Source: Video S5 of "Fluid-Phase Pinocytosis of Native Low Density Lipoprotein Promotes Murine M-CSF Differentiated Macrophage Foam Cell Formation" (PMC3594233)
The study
The authors grow macrophages from mouse bone marrow for a week in the growth factor M-CSF and ask how they take up native low-density lipoprotein (LDL). One route considered is macropinocytosis, in which membrane ruffles fuse with the plasma membrane to enclose fluid in large vacuoles. They test drugs against PI3-kinases and actin polymerization, among others.

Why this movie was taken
It is the drug-vehicle control of a set of four; the other three use wortmannin, cytochalasin D or LY294002. Wild-type (C57BL/6) macrophages were pretreated 30 min with vehicle (DMSO) without serum or M-CSF, then given fresh serum-free medium with 50 ng/ml M-CSF plus vehicle and filmed during that 30 min treatment. Single panel, phase contrast, 20X objective, 37°C; no fluorescent marker, so grey levels are optical contrast only. One image every 10 s for 30 min (180 images; the file repeats frames). No clock or scale bar is printed.

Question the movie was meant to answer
Without inhibitor, what do the cell edges and cytoplasmic vacuoles do during the 30 min with M-CSF, as a baseline for the drug-treated cells?

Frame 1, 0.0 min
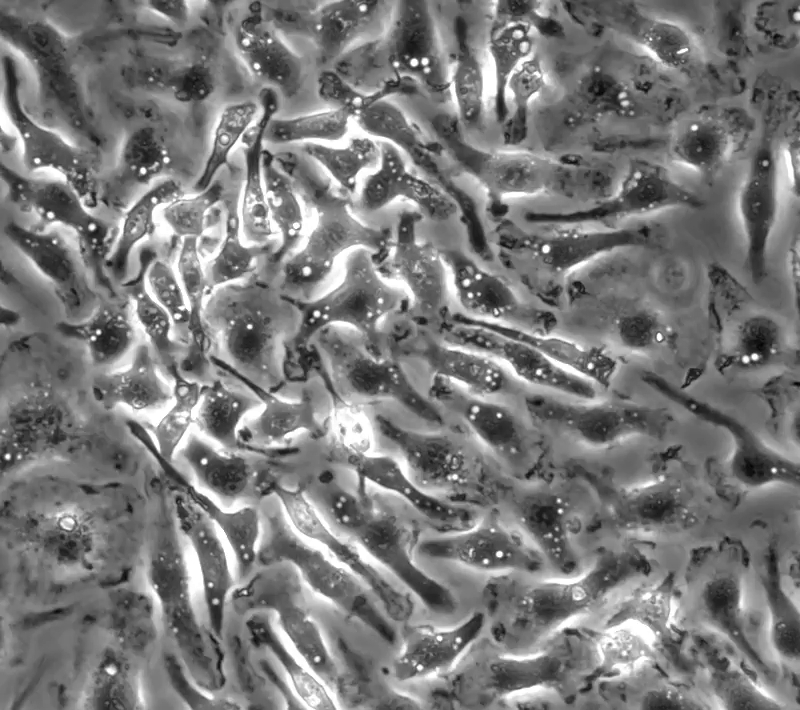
These mouse bone-marrow macrophages take up LDL partly by drinking the surrounding fluid, and this vehicle control shows that machinery without inhibitors. From other work, M-CSF binding to its receptor CSF1R activates PI3-kinase and Rac-driven actin assembly. The plasma membrane then rises into ruffles, some of which close over medium to form macropinosomes. These travel inward, fuse and shrink as they mature toward lysosomes, so any LDL in the fluid is carried in without needing a receptor.

The cells have just come out of 30 min without M-CSF, and they form a crowded, adherent layer of mixed shapes: many are spindle-like with long tails, while others lie broad and thin around a dense central body. Dark, crumpled folds at several margins and process tips are probably ruffles, so edge activity may not be zero at the start, though one still cannot show whether they move. Many cells already hold round, phase-bright vesicles, often clustered beside the cell centre. These could be macropinosomes left from earlier growth in M-CSF, or other refractile bodies such as lipid droplets; phase contrast alone cannot settle it. New vacuoles that appear behind ruffling edges and move inward would be the more telling sign of macropinocytosis.

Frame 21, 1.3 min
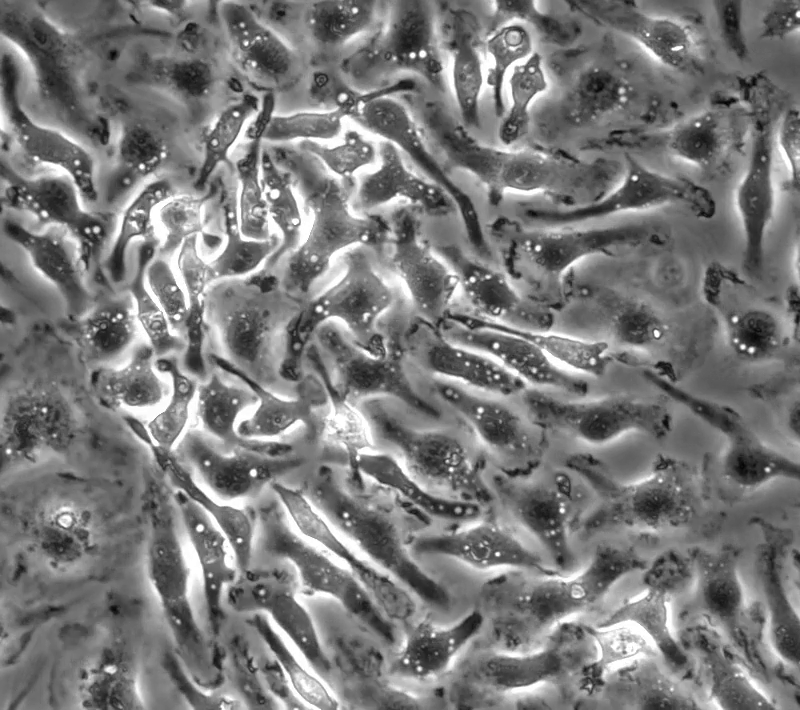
The macrophages are already ruffling vigorously, so the dark folds suspected at the start are indeed mobile membrane. Their outlines change between successive views about 15 s apart, while most cell bodies barely shift. One broad, flat cell raises a new dark fold along a previously smooth margin by about 0.9 min, while the crumpled fold on its neighbour's edge keeps reshaping. A long process on another cell ends in a newly curled tip. Turnover this fast in the thin margins fits continual actin assembly and disassembly, probably driven by CSF1R through PI3-kinase and Rac. Without a pre-M-CSF recording, how much is new stimulation and how much residual activity stays open.

Cup closure is harder to establish. Over the centre of one star-shaped cell, a thin, bright-edged ring opens among small refractile vesicles from about 1.0 min. It is probably a circular ruffle on the upper surface, seen from above, although a large pale vacuole could look similar. Many bright vesicles elsewhere simply persist, and I cannot trace any vacuole from a ruffle inward yet.

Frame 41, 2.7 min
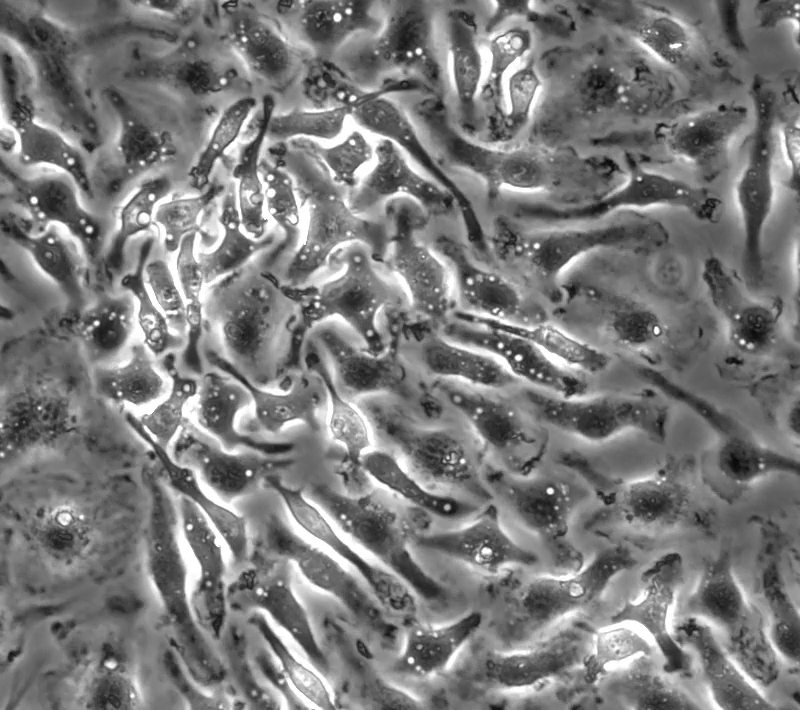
Two macrophages now give the best evidence so far of ruffles turning into macropinosomes. In a broad, flat cell, the dark fold on its margin thickens and creeps inward until about 2.0 min, then rounds into a ring just inside the edge by 2.2 to 2.6 min. By 2.7 min that ring is a small dark remnant with a few pale vesicles beside it, behind a smoother margin. In the star-shaped cell, the ring on its upper surface tightens to a crescent by 1.9 min; a round, pale vacuole occupies its centre at 2.2 min and turns bright by 2.4 min. Ruffle closure and sealing, with actin then disassembling, would explain both orders, although sealing itself is not resolved.

The first cell's neighbour raises fresh folds meanwhile, so ruffling is local and recurrent, moving from site to site within about a minute.

Vacuoles also merge. In an elongated cell beside the star-shaped one, two separate bright vesicles approach by 1.3 min, form one oblong body at about 1.6 min and are a single round vacuole from 1.7 min. Homotypic fusion explains this better than swelling or a focus shift, since two objects become one.

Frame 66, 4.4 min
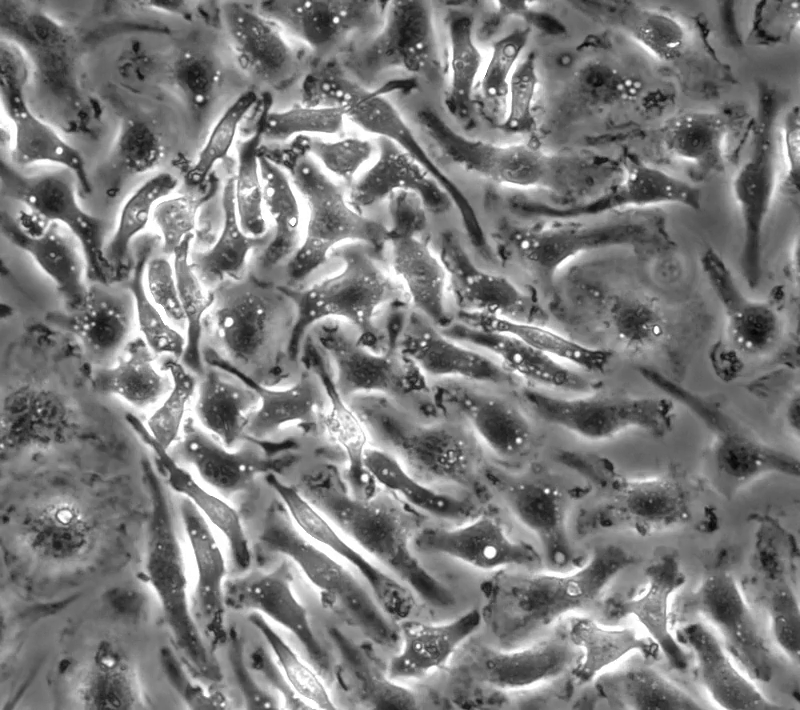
The macrophages now carry several cups through to macropinosomes. In the broad, flat cell with the marginal ring, the pale vesicles left at that site gather by 2.9 min, become one round vacuole at 3.0 min and a compact bright one by 3.2 min. The cup there therefore probably trapped fluid instead of merely collapsing. Over the same cell's nucleus, a faint oval outline seen from about 2.4 min shifts to the nuclear edge, turns pale inside by 3.4 min and is replaced by a large bright vacuole at 3.7 min, consistent with a cup formed on the upper surface.

The star-shaped cell already holds a bright vacuole, with curved bright outlines around it, probably further surface folds. The vacuole becomes larger and paler at 3.0 min, then bright again from 3.4 min as the outlines fade. Fusion with newly captured fluid would explain this, though swelling or focus may contribute.

Another flat cell draws crumpled, partly ring-like folds at 2.9 to 3.0 min into pale vesicles, which form a bright group near its nucleus by 4.4 min. Elsewhere a curled marginal fold compacts by 3.5 min and is gone by 4.4 min without leaving an obvious vacuole, so ruffles need not all yield large macropinosomes.

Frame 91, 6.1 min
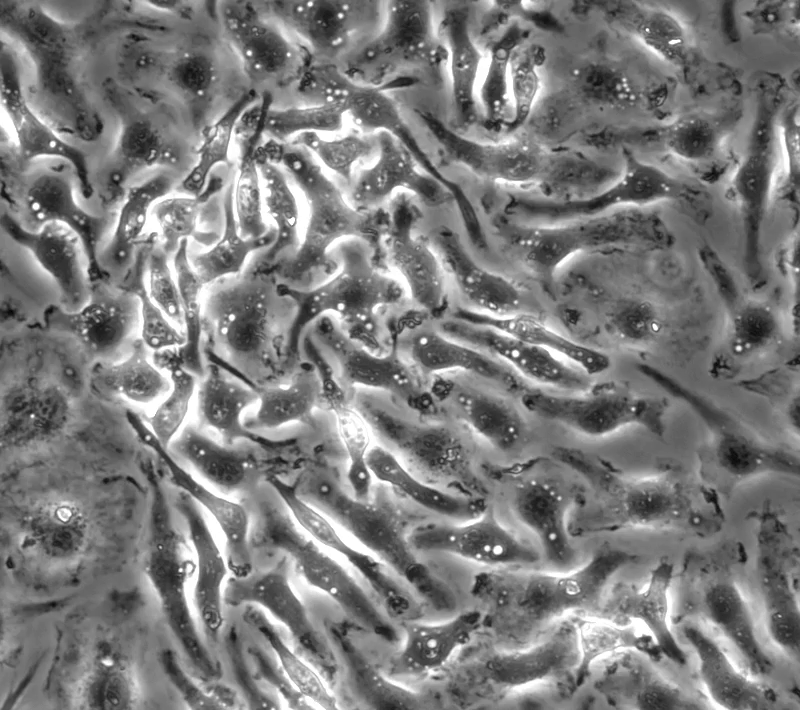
The macrophages now give two more sequences that fit ruffle closure followed by vesicle formation. In the round-bodied cell with a long process, a crumpled, partly ring-like fold at the margin compacts after 4.4 min. From about 5.3 min, bright vesicles sit between that site and the nucleus. Another cell likewise replaces a crumpled fold with a cluster of bright vesicles. Sealing of the cup, shedding of its actin and inward transport would explain this order, though I cannot follow a single vesicle throughout.

Larger vacuoles are also changing. The perinuclear one noted earlier shrinks. The star-shaped cell's large vacuole also shrinks, losing roughly two-fifths of its projected area between 4.6 and 5.9 min, while a separate small vesicle brightens nearby and comes to lie beside it by 5.9 min. The pair is thus an old vacuole losing fluid and a second vesicle arriving; I see no sign of fission.

Ruffling meanwhile shifts site: one broad cell's marginal fold peaks near 5.3 min and subsides, while neighbouring central cells build thick new folds from about 5.3 min.

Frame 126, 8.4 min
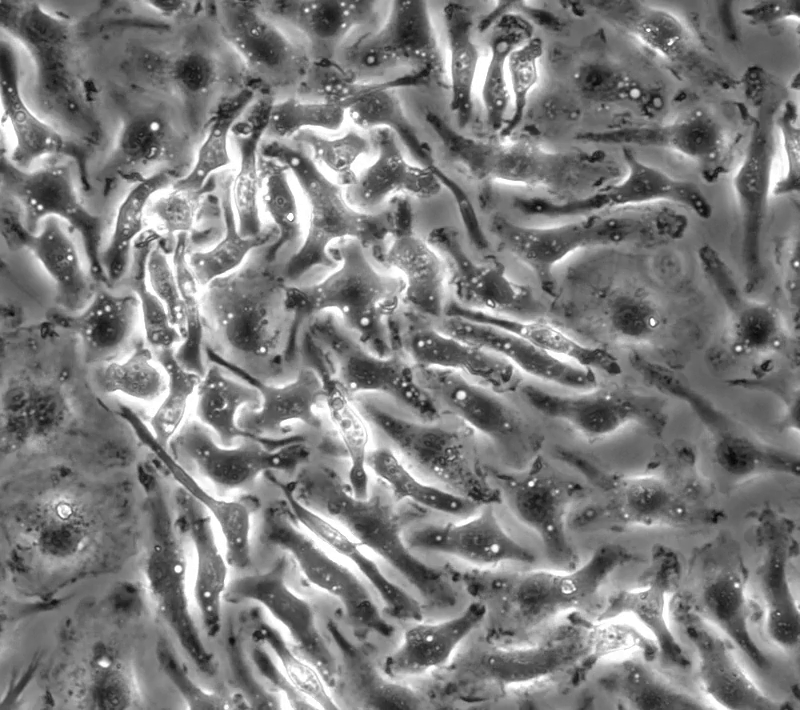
The macrophages show macropinosomes forming and maturing in three cells that can be followed closely. In one flat cell, a dark-rimmed ring appears near its thin periphery at about 7.3 min, turns pale by 7.6 min, then moves toward the nucleus while shrinking into a compact bright vacuole by 8.4 min. In a central cell, the crumpled, ring-like fold at one end gives way to a pale round vacuole at about 7.3 to 7.6 min, which also becomes smaller and brighter as it shifts slightly toward the cell body. A broad, flat cell does the same: a crown of folds at 6.1 to 6.4 min yields a pale vacuole that docks, bright, beside older vesicles by 8.0 min.

This order fits a ruffle cup sealing, its actin coat dispersing, and the vacuole then losing water and membrane as it travels inward. Shrinkage would concentrate trapped solutes, probably adding to the brightness, though focus may contribute. The seal itself is not resolved.

Ruffling continues alongside: a slender cell builds a thick crown of folds at one end from about 7.3 min. Uptake is thus asynchronous, each cell cycling through it locally.

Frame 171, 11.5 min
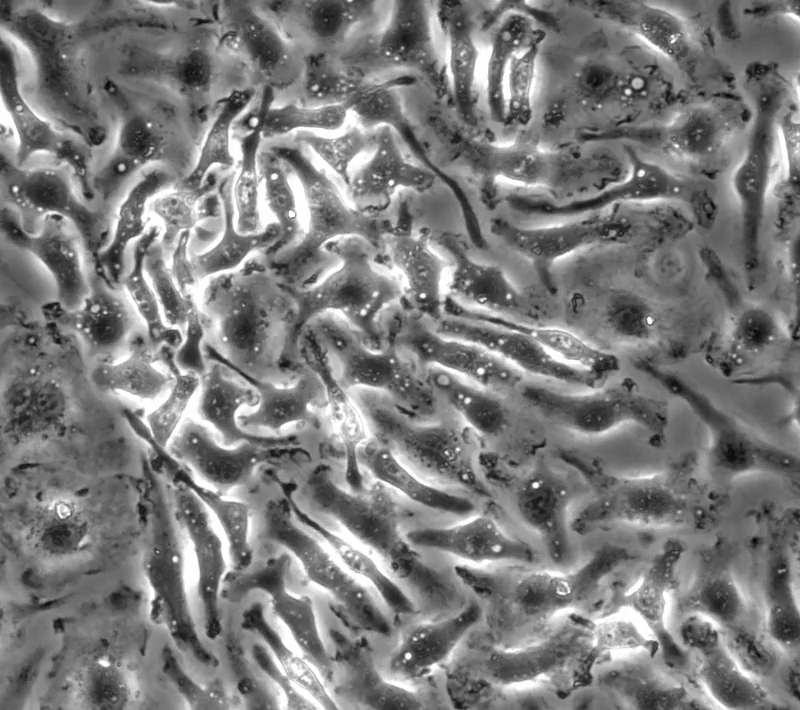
The macrophages keep adding macropinosomes and now merge them visibly, most clearly in one broad, flat cell. It ruffles near its nucleus from about 9.3 min, and by 10.8 min the folds have given way to several pale vesicles. At 11.0 min two larger ones touch, at 11.1 min a single round vacuole takes their place, and by 11.5 min it is bright beside an older one. Two bodies becoming one larger body within about 10 s is what homotypic fusion would produce; overlap in projection is less likely because they do not separate again. In the field as a whole, the number of large bright vacuoles stays about the same, so formation and shrinkage are roughly balanced.

Two new vacuoles repeat the order noted earlier. One flat cell shows a dark-rimmed round body at 10.4 to 10.9 min, replaced by a compact bright vacuole at 11.5 min; a central cell gains a pale round one after 10.9 min. Actin shedding and fluid loss probably explain the optical change.

Ruffling shows no sign of fading, with fresh folds on several margins. One short, rod-like cell balloons a ring-like fold at its tip by 10.0 min, then smooths without an obvious large vacuole, consistent with a failed cup.

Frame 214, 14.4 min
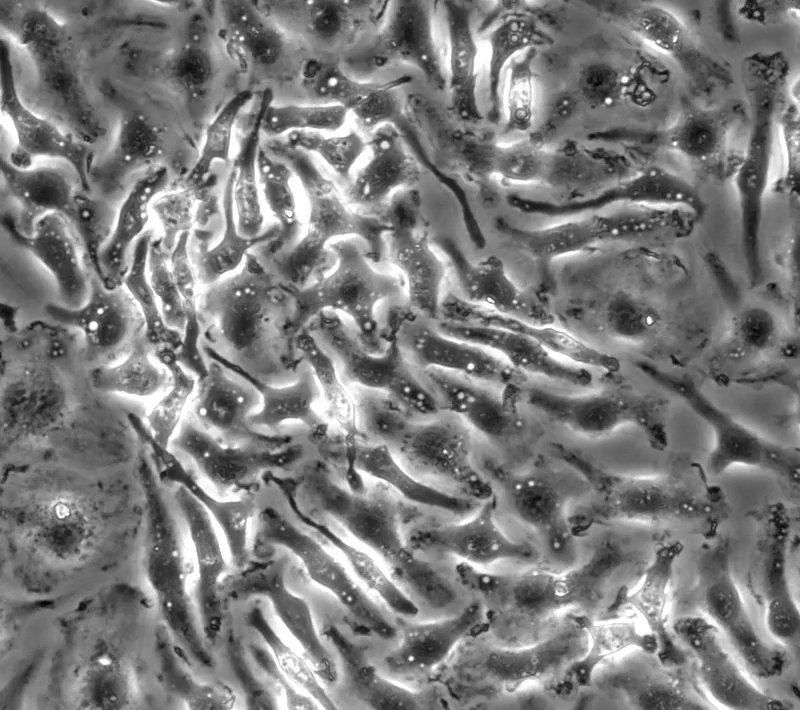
The macrophages are in a steady cycle of ruffling, fluid capture and vacuole shrinkage. The broad, flat cell that held two conspicuous vacuoles shows the overlap. Those two become smaller and lie closer to the nucleus by about 12.9 min. On another side of the nucleus, a small dark fold at 11.7 to 12.1 min is replaced by a pale vacuole at 12.3 min, bright by 12.7 min, so the cell also gains a third. New folds meanwhile rise beside the older pair and spread into a crumpled, partly ring-like chain by 14.4 min. That cell is probably maturing earlier macropinosomes while building new cups on its dorsal surface.

A central broad cell gathers dark-rimmed bodies along one margin at 12.9 to 13.4 min, then holds bright vesicles there by 14.4 min. An elongated cell's ruffled end similarly smooths after 12.9 min, leaving a row of vesicles. Both orders fit sealing and actin loss, though closure remains unresolved. The pale vacuole seen at 11.5 min becomes smaller and sharper by 13.4 min, consistent with fluid loss.

A few irregular bright bodies barely change, so not every refractile vesicle is a fresh, rapidly maturing macropinosome.

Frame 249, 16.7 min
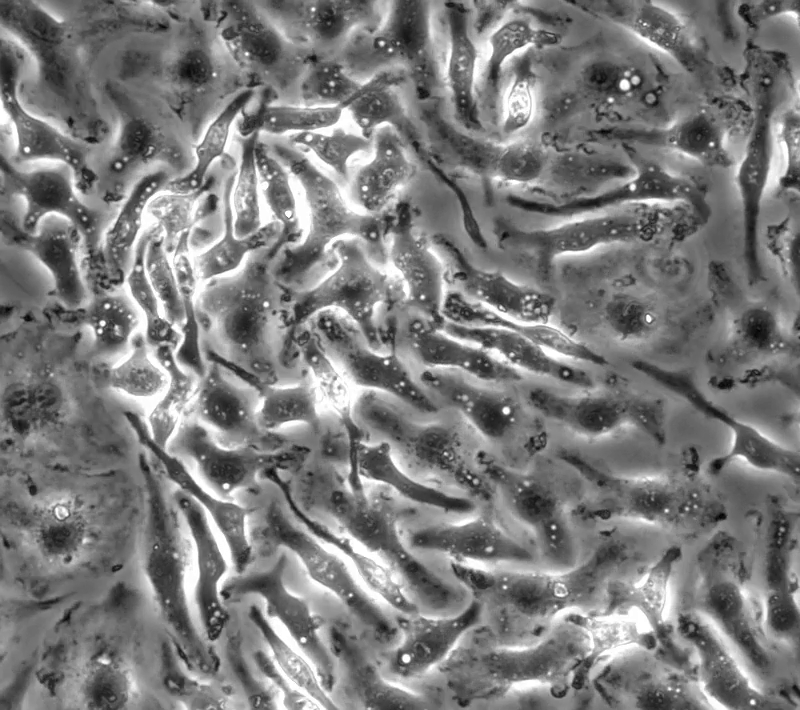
The macrophages now complete the clearest ruffle-to-vacuole sequence so far, in the broad, flat cell that had rebuilt a chain of folds on its surface. That chain draws together into a compact group of dark-rimmed rings by 14.8 min and is replaced by large, pale vacuoles at 15.0 min. The largest is elongated at first, rounds up by 15.4 min and has lost roughly two-fifths of its projected area by 16.7 min, while brightening beside the nucleus. Cup closure with actin loss probably explains the fast step, under half a minute, and water and membrane loss the slower shrinkage. In other bone-marrow macrophages, such shrinkage depends on sodium and chloride leaving the vacuole (PMC9203271). Sealing itself is still inferred, and older vacuoles nearby may have joined the group. Fresh folds rise beside them from 15.4 min and leave one dark-rimmed, pale vacuole by 16.7 min.

Other cells are at different stages. The elongated cell whose end had smoothed ruffles there again by about 15 min, so a used site can be reused. A neighbour collects dark-rimmed bodies at its tip from about 15.9 min. In a round-bodied cell, one large bright vacuole shrinks while several smaller vesicles become prominent, consistent with maturation plus fresh uptake or fission.

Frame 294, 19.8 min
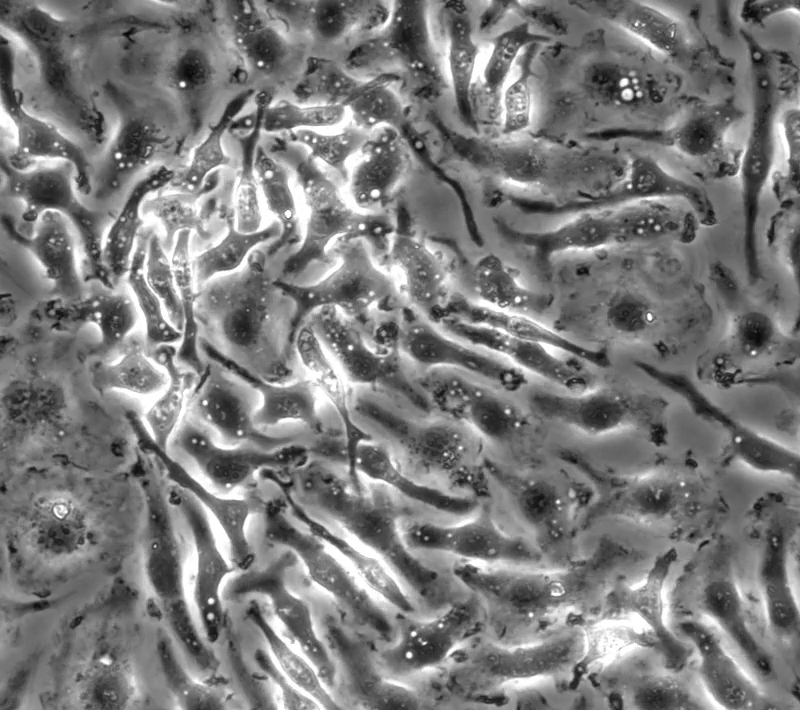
The macrophages run another round of uptake at a site that has just been used, so vacuoles accumulate in batches. In the broad, flat cell with the clearest earlier sequence, new dark-rimmed folds gather beside the existing vacuoles by 17.3 min and encircle a pale patch at 17.7 to 18.1 min, probably a cup still open. Several pale vesicles replace the folds at 18.5 min; two touching bodies at 18.7 min become one oblong vacuole at 18.9 min and a round one at 19.1 min. By 19.8 min it is smaller and brighter within a tight cluster of vacuoles over the cell centre. Repeated cup closure followed by homotypic fusion and fluid loss explains this order.

The elongated cell that had ruffled again now holds a row of bright vacuoles behind that end, and the dark-rimmed bodies at its neighbour's tip give way to a bright vacuole by 17.3 to 17.7 min. A flat cell beside the crowd repeats the whole order: a ring at 17.1 to 17.4 min, pale inside at 17.7 min, is a large bright vacuole by 18.1 to 18.4 min, which moves to the nucleus and shrinks by 19.8 min.

New ring-like folds on central cells show that cup building continues, while several irregular refractile bodies persist, probably a separate, slower class.

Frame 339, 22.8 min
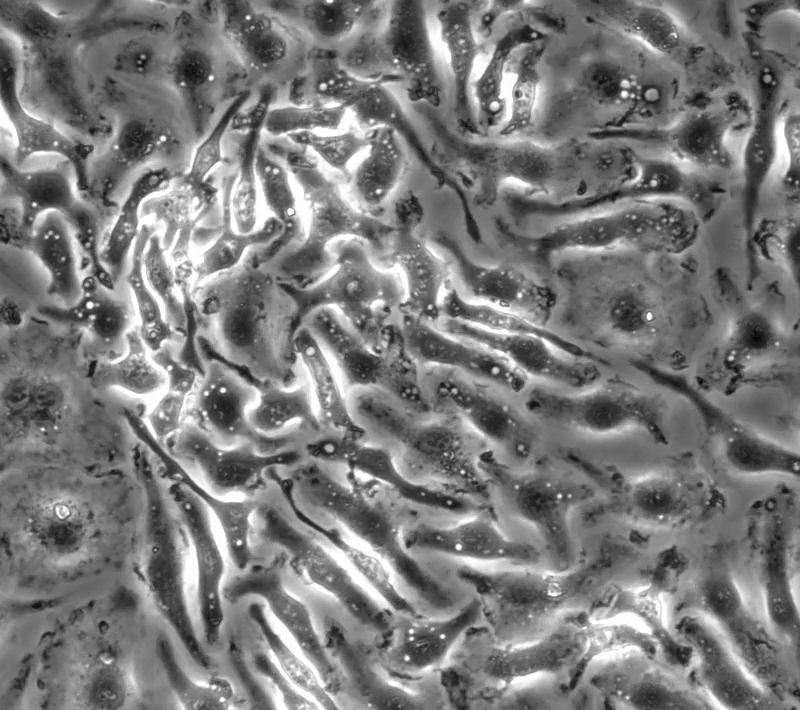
The macrophages keep restarting the uptake cycle instead of slowing, and the broad, flat cell that has used one flank repeatedly completes yet another round there. Its cluster of bright vacuoles shrinks while crumpled folds build beside it from about 20.4 min and tighten into a compact crown by 21.8 to 22.1 min. A large, pale vacuole takes the crown's place at 22.2 to 22.4 min. A newly sealed macropinosome beside shrinking older ones explains this mix of sizes.

A cell at the edge of the crowded region repeats the order: its folded flank holds a chain of bright vacuoles by about 21.3 min, still there at 22.8 min. The elongated cell again builds folds at its reused end while vacuoles remain behind it.

Whole-cell shape changes too. A spindle-like cell curls and then withdraws its long process by 22.8 min, while a pale vacuole persists at its opposite end. A rounded, bright cell becomes flatter, probably by respreading. Both suggest adhesion and actin remodelling beyond cup formation, with no visible link to uptake.

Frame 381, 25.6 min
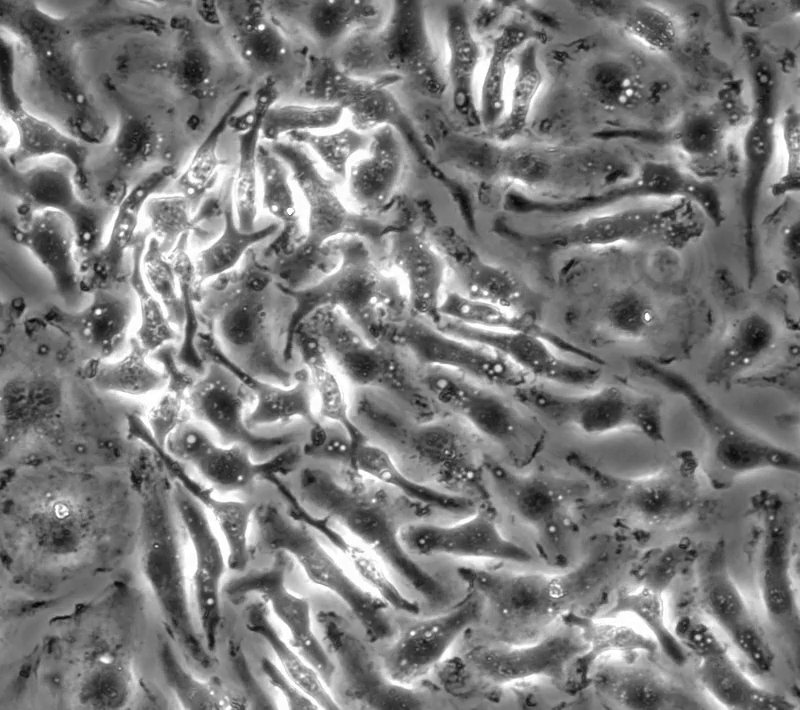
The macrophages carry the latest uptake round through to maturation while other cells start new ones. In the broad, flat cell, the pale vacuole that left the crown of folds travels inward right away, reaches the cluster beside the nucleus by about 23.1 to 23.3 min, and is compact and smaller by 25.6 min. Inward transport with fluid loss fits; whether the vacuoles fuse or only dock is unresolved. Folds on another side of that nucleus at 23.1 to 23.9 min leave only a few small bright vesicles, so closure can also yield small packets.

A slender cell in the crowded region repeats the sequence quickly: a dark-rimmed ring becomes a pale vacuole, then a small bright one by about 24 min. Another cell there shows crumpled folds around 25.1 min and conspicuous bright vacuoles at 25.6 min.

Not every ruffle pays off. The broad cell at the crowd's centre raises ring-like folds at opposite margins by 23.3 min, yet these subside by 24.7 min without an obvious large vacuole, probably unsealed cups. Several irregular refractile bodies still persist, supporting a separate, slower class.

